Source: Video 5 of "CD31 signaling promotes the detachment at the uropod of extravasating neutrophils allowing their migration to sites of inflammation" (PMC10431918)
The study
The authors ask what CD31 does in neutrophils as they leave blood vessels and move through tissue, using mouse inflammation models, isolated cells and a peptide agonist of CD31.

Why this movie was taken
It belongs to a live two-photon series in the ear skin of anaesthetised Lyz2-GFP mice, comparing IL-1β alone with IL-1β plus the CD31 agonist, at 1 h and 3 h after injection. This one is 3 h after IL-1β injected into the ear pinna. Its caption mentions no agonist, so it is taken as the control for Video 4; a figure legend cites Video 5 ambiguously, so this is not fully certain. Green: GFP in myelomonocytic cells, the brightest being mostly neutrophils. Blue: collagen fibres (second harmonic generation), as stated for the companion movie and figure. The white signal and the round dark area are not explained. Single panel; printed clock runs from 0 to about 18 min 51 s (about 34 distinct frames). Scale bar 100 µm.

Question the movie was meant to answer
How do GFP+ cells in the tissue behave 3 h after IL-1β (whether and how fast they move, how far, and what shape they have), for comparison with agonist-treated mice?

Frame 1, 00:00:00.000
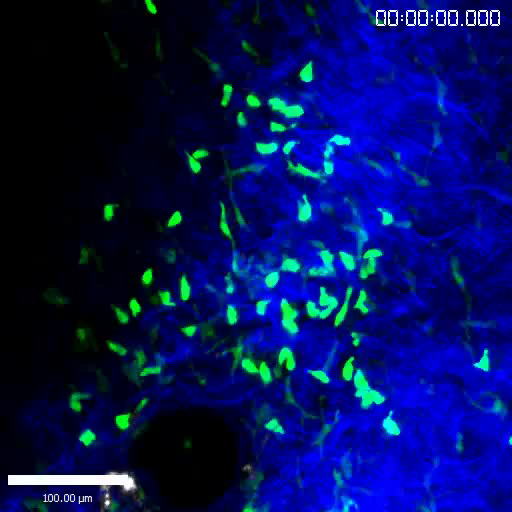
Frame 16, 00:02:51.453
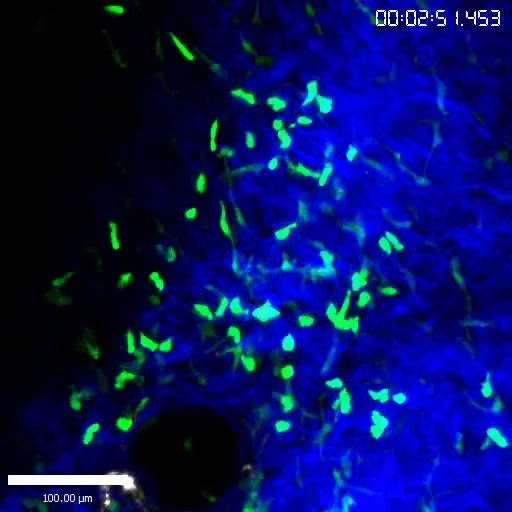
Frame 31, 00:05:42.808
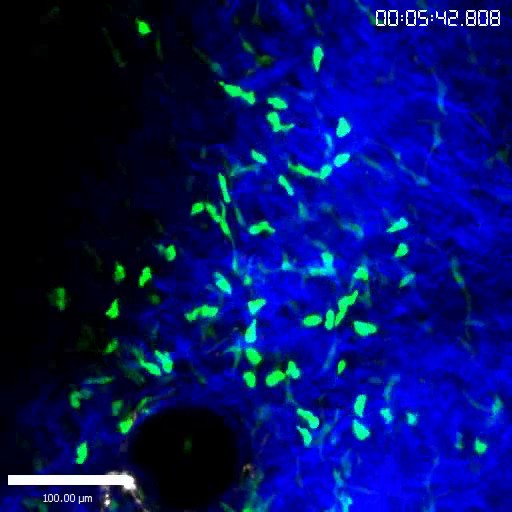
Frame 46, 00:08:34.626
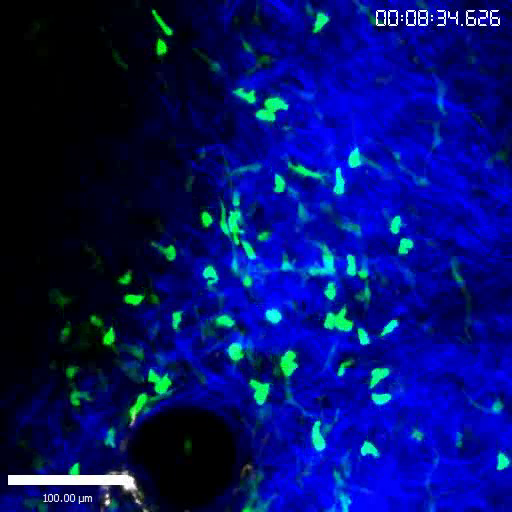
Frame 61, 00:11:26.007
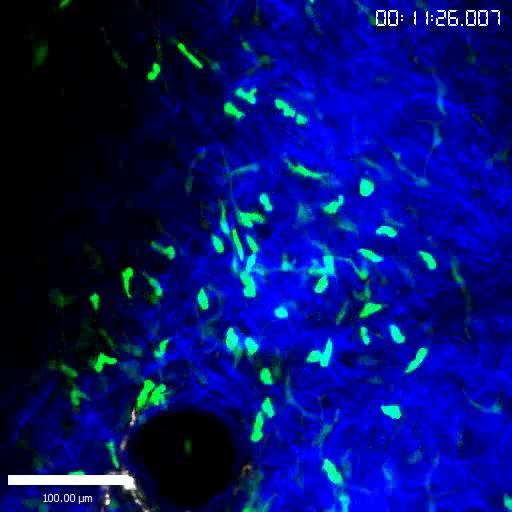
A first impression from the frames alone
Two thin rod-shaped neutrophils, several minutes apart, use the same oblique route and both lose their rod shape near the same place. Seen: a bright rod enters from the upper edge and runs along an oblique line. By about 5:42 it reaches the upper group, where it can no longer be told apart as a rod. From about 7:25 a second thin rod enters on nearly the same line, speeds up, and by about 13:08 reaches almost the same spot, where only a compact body remains. Most neighbours stay pear-shaped or oval. Inference: the line is probably a fixed narrow channel (capillary, lymphatic, nerve sheath or collagen cleft) whose bore imposes the rod shape, and the end point may be an exit into wider tissue or a junction. If it is a vessel, these cells would still be intraluminal and their speeds should not be pooled with interstitial migration. A trail left by the first rod is less likely because another cell between them turned off the line.

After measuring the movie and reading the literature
Rod-shaped neutrophils reuse two narrow hidden routes
In one movie of inflamed mouse ear skin, four passages of thin, fast, rod-shaped neutrophils use just two fixed routes, each taken twice within about 0 to 3 micrometres, and the cells bulge at the front and shorten where one route reaches a cluster of cells, as if squeezing out of a capillary-sized tube that the movie does not show.

What guides these cells could not be tested: there is no vessel label and no depth information. What follows is seen in one movie of one mouse, in four passages on two routes.

Three hours after IL-1β, most motile bright cells are short, about 15 by 8 µm, and move at about 8 µm/min (46 of 49 tracks). The other three are rods, and are the three fastest. One enters from the upper edge, 25-37 µm long but only 4-5 µm wide, and glides along an oblique line at 15 µm/min. Minutes later a second takes the same line, within 1.6 µm. They share 77 µm of path; no other pair shares more than 10 µm, and random placement never exceeded 41 µm. Only rods use this line. At its inner end both do the same thing: the front swells while a thin tail is still drawn out behind, and for the second rod the area stays constant. Each then merges with a resident cell, so later shape is not followed.

A second route starts at the same corner. A short cell there lengthens and runs down an arc; near the end of the movie a rod climbs it the other way. This is weaker: 48 µm shared, just above the largest of 2,000 random placements (47 µm), partly hand-joined, and a compact cell crosses the arc.

Inference: opposite directions, pauses and micrometre-per-minute speeds mean active crawling, and reuse with a fixed place of swelling suggests a fixed narrow guide (about 90%). A blood capillary is likeliest (about 65%), because stained skin capillaries around S. aureus beads hold just such neutrophils (PMC4192594). Against it, no lumen is visible in the collagen signal, and perivascular or nerve tracks are not excluded. Whether the cells leave a vessel or enter a wider one is open. The first reader's argument from the intermediate cell fails: it never joined the line. Video 4 gave no travelling rod, but was poorly trackable.

The source paper does not mention this. It calls the 3 h cells extravasated and tracks 'interstitial' cells with no vessel marker described. If rods were pooled, a few of the longest and fastest control cells may be intraluminal; with three of 49 tracks, averages should change little, and whether they were pooled is unknown.

The behaviour is known in kind. New are the sterile setting, where the nearest paper found it rare, and the repeated swelling at one place. Intravenous dye with three-dimensional recording at the corner would decide.

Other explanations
1. Track outside a vessel (perivascular, nerve sheath, collagen cleft): explains reuse and two-way use, and the dim elongated cells beside the routes. Narrow bore and front-first swelling fit a tube somewhat better, but do not exclude it. About 20%.
2. Initial lymphatic: neutrophils crawl there at 4-6 µm/min with straightness about 0.4 (CFA+antigen, cremaster; PMC5347029), against 14-17 µm/min and 0.93-1.0 here. About 5%.
3. Trail left by the first cell without a channel: does not explain the bore, the place of swelling or two arms sharing an end. The first reader's argument against it fails, because the intermediate cell was never on the line. About 5%.
4. Chance or overlap at different depths: 77 µm against 9.6 µm for the next pair and at most 41 µm in 2,000 random placements for the oblique route; weaker for the arc. About 5%.
5. Drift or repeated frames: excluded.
6. Fast cells are simply thin: a fast compact track (11.8 µm/min) is 6.2 µm wide and 10 µm long, so speed alone does not make a rod; only three rod tracks, so not excluded as a contributor.

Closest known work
PMC4192594 (opened), nearest: mouse flank skin with S. aureus beads; neutrophils 'elongated like sausages' crawl back and forth inside PECAM-1+ capillaries under 10 µm, shown inside by 3D stacks. Same: shape, linear two-way crawling, several cells in one capillary. Different: infection; sterile beads gave fewer than one per 10 capillaries; emigration from capillaries was never seen. Left as new here: the same look in sterile IL-1β ear skin, two cells minutes apart on one route, and front-first swelling at one place; vessel identity is unproven.
PMC7220926 (opened): successive neutrophils take alternate branches at capillary bifurcations in liver and lymph node (23 of 32 pairs). Here both oblique rods went to the same side, but minutes apart and at no proven bifurcation.
PMC5347029 (opened): crawling in lymphatics, slower and less straight.
PMC9038224 (opened, hits only): review stating that interstitial neutrophils do not follow predetermined tissue paths.
PMC10407253, PMC9672103 (search abstracts only): transmigration hotspots; nothing on rods in the abstracts.

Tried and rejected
Lumen in SHG along the routes: none visible. Drift: none. Chance: all track pairs and two sets of random placements. Exclusive use by rods: true of the oblique route; on the arc a compact cell crosses but none follows it. A first null still contained the other rod and reached 54 µm; it was replaced by one against compact tracks only. The tracker split the second arc rod; it was followed backwards and partly joined by hand. Video 4's rod-like object at frame 86 was followed and rejected as a travelling rod. Compact-cell overlaps of 16-31 µm in Video 4 were not pursued.

